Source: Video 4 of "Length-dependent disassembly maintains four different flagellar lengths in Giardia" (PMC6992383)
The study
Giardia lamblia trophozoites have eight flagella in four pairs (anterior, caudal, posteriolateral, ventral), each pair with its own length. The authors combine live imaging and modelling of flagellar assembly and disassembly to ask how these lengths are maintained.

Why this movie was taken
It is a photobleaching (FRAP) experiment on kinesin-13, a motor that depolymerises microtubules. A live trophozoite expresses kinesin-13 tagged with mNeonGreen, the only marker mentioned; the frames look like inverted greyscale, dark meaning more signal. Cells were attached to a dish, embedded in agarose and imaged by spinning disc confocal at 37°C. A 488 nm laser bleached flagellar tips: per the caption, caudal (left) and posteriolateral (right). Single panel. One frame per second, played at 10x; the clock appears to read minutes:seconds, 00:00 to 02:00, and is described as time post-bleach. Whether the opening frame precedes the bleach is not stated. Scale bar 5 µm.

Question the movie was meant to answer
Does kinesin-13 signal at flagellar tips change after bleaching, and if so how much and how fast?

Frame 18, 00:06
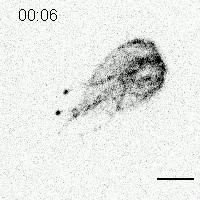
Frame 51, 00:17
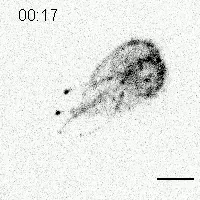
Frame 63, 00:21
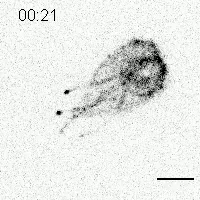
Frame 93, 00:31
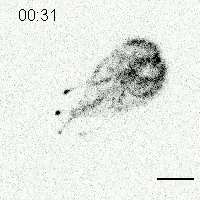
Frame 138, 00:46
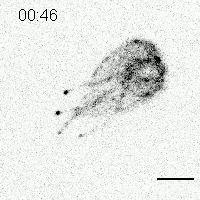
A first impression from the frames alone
Tip kinesin-13 may comprise a fast-exchanging and a slowly exchanging pool. Seen: both bleached tips regain labelled motor within tens of seconds, but gains slow after about 01:28 while the tips remain weaker than their partners. By the notes' measurements they reach about 55% and 40% of the opening signal. Established: incomplete FRAP recovery can mean a tightly held fraction, slow exchange, or loss of labelled motor from the supply. Inference: part of the tip motor may be bound to microtubule ends or a tip cap for minutes, while the rest turns over quickly. The two pools could differ in depolymerising activity. Saturation, fading, focus changes and a single pre-bleach image keep a true plateau unproven.

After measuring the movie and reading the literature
Bleached flagellar tips regain only some motor
After two flagellar tips of one Giardia cell are bleached, only about half of their kinesin-13 signal returns in two minutes; the source paper already reports this as a small mobile fraction, and the movie cannot separate two binding pools from one slowly exchanging pool.

The tests that would settle two pools (longer unsaturated recordings, a second bleach of the same tip, mutants) cannot be run here, and the one available kinetic test does not favour two rates. What follows rests on two bleached tips in one cell.

Kinesin-13, a motor that takes microtubules apart, gathers at the tips of Giardia flagella. One caudal and one posteriolateral tip are bleached and their partners left alone. The opening image precedes the bleach.

The observation holds in 2 of 2 tips. By 105-120 s the caudal tip has regained 0.55 and the posteriolateral 0.42 of the opening signal; they carry 0.60 and 0.51 of their partners' signal. Gains slow, but the last half-minute slope, -0.02 +/- 0.05 per minute, is too uncertain to prove a plateau. Opening tips are clipped, which makes recovery look slightly too large. Correcting the caudal tip by its partner's fading raises its end value to 0.71, so the size of the shortfall is soft.

The cause is untested. Two exponentials were preferred over one in 0 of 6 fits (two tips, three corrections). One exponential forced to full recovery was worse than a free plateau in 5 of 6, which allows a fixed fraction. Yet one diffusion-type component forced to full recovery fitted better than the free plateau in 3 of 6 and worse in 3 of 6. In simulations, pools of 5 and 100 s or 10 and 300 s would nearly always be seen, but 20 and 600 s usually not. My approximate reading of the published average does depart from a single exponential, though averaging 19 tips could do that. So slow retention is likely; a separate bound pool is possible; a difference in depolymerising activity is wholly untested.

The source paper made the main point already. It gives maximum recovery of about 30% and calls this a small mobile fraction, repeats it in the Discussion, and plots it in Fig. 8H and Fig. 8 supplement 2 for three flagellar types. Fig. 8G appears to show this very cell. The movie's cell recovers more than the published averages, but my values come from display-scaled greys. Figs 6, 7 and Fig. 8 supplement 1 contain no FRAP. A later modelling paper cites the one-minute recovery without discussing the missing part in the passages read.

The other movies opened show IFT81 and cannot repeat the test; their spots recover partly too. The finding is real, ordinary and in print.

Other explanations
(1) One pool trapped by anterograde transport and recapture, leaking slowly. For: authors' transport scheme; diffusion-type full recovery fits better in 3 of 6 cases. Against: worse in the other 3 of 6; published caudal mean stays near 0.31 to about 170 s; the authors' model expects a steady gradient within seconds. About 45%.
(2) A bound or immobile fraction beside a mobile one. For: free plateau preferred over full exponential recovery in 5 of 6 fits; late slope near zero; Fig. 8H. Against: two exponentials preferred in 0 of 6; no measurement of binding. About 35-40%.
(3) Supply depletion or imaging bleach of arriving motor. For: body falls to 0.86, intact caudal tip to 0.81; the caudal end value rises to 0.71 when corrected by its partner. Against: both tips still fall short after every correction. Main cause 10-15%; contributor likely.
(4) Saturation, focus or drift. For: opening tips clipped, intact tips more so. Against: clipping inflates recovery and no intact tip shows a matching loss. Under 5%.

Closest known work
Nearest: PMC6992383 (source, opened): same experiment, same partial recovery, same mobile-fraction reading. Left as new: only my inconclusive one- v two-component comparison.
PMC7744062 (opened in part): modelling follow-up citing the Giardia FRAP as recovery on about 1 min and treating the gradient as relaxing fast; the passages read do not discuss the unrecovered part.
PMC5662288 (opened in part): Chlamydomonas kinesin-II leaves IFT trains at the tip and returns by diffusion; different motor, bleached in mid-flagellum.
PMC2984613 (abstract only, not opened): trypanosome kinesin-13 at the flagellar tip; no FRAP in the abstract.

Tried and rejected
First tip regions were misplaced and were redone in a check. Two-exponential fits were degenerate, with errors larger than most parameters. Fig. 8H points read by eye favoured a diffusion-type (AICc -193.8) or two-exponential (-190.2) curve over one exponential (-170.2). This goes against a simple single exponential in the published average; it is not proof of two pools, since the points are approximate and averaging 19 tips can stretch a curve. Faster fading of retained tip motor than of the body was tried as a sign of slow exchange: the intact caudal tip fades more (0.81 v 0.86) but the intact posteriolateral less (0.94), 1 of 2, so it was dropped. IFT81 movies were tried as a contrast but differ in site and protein.

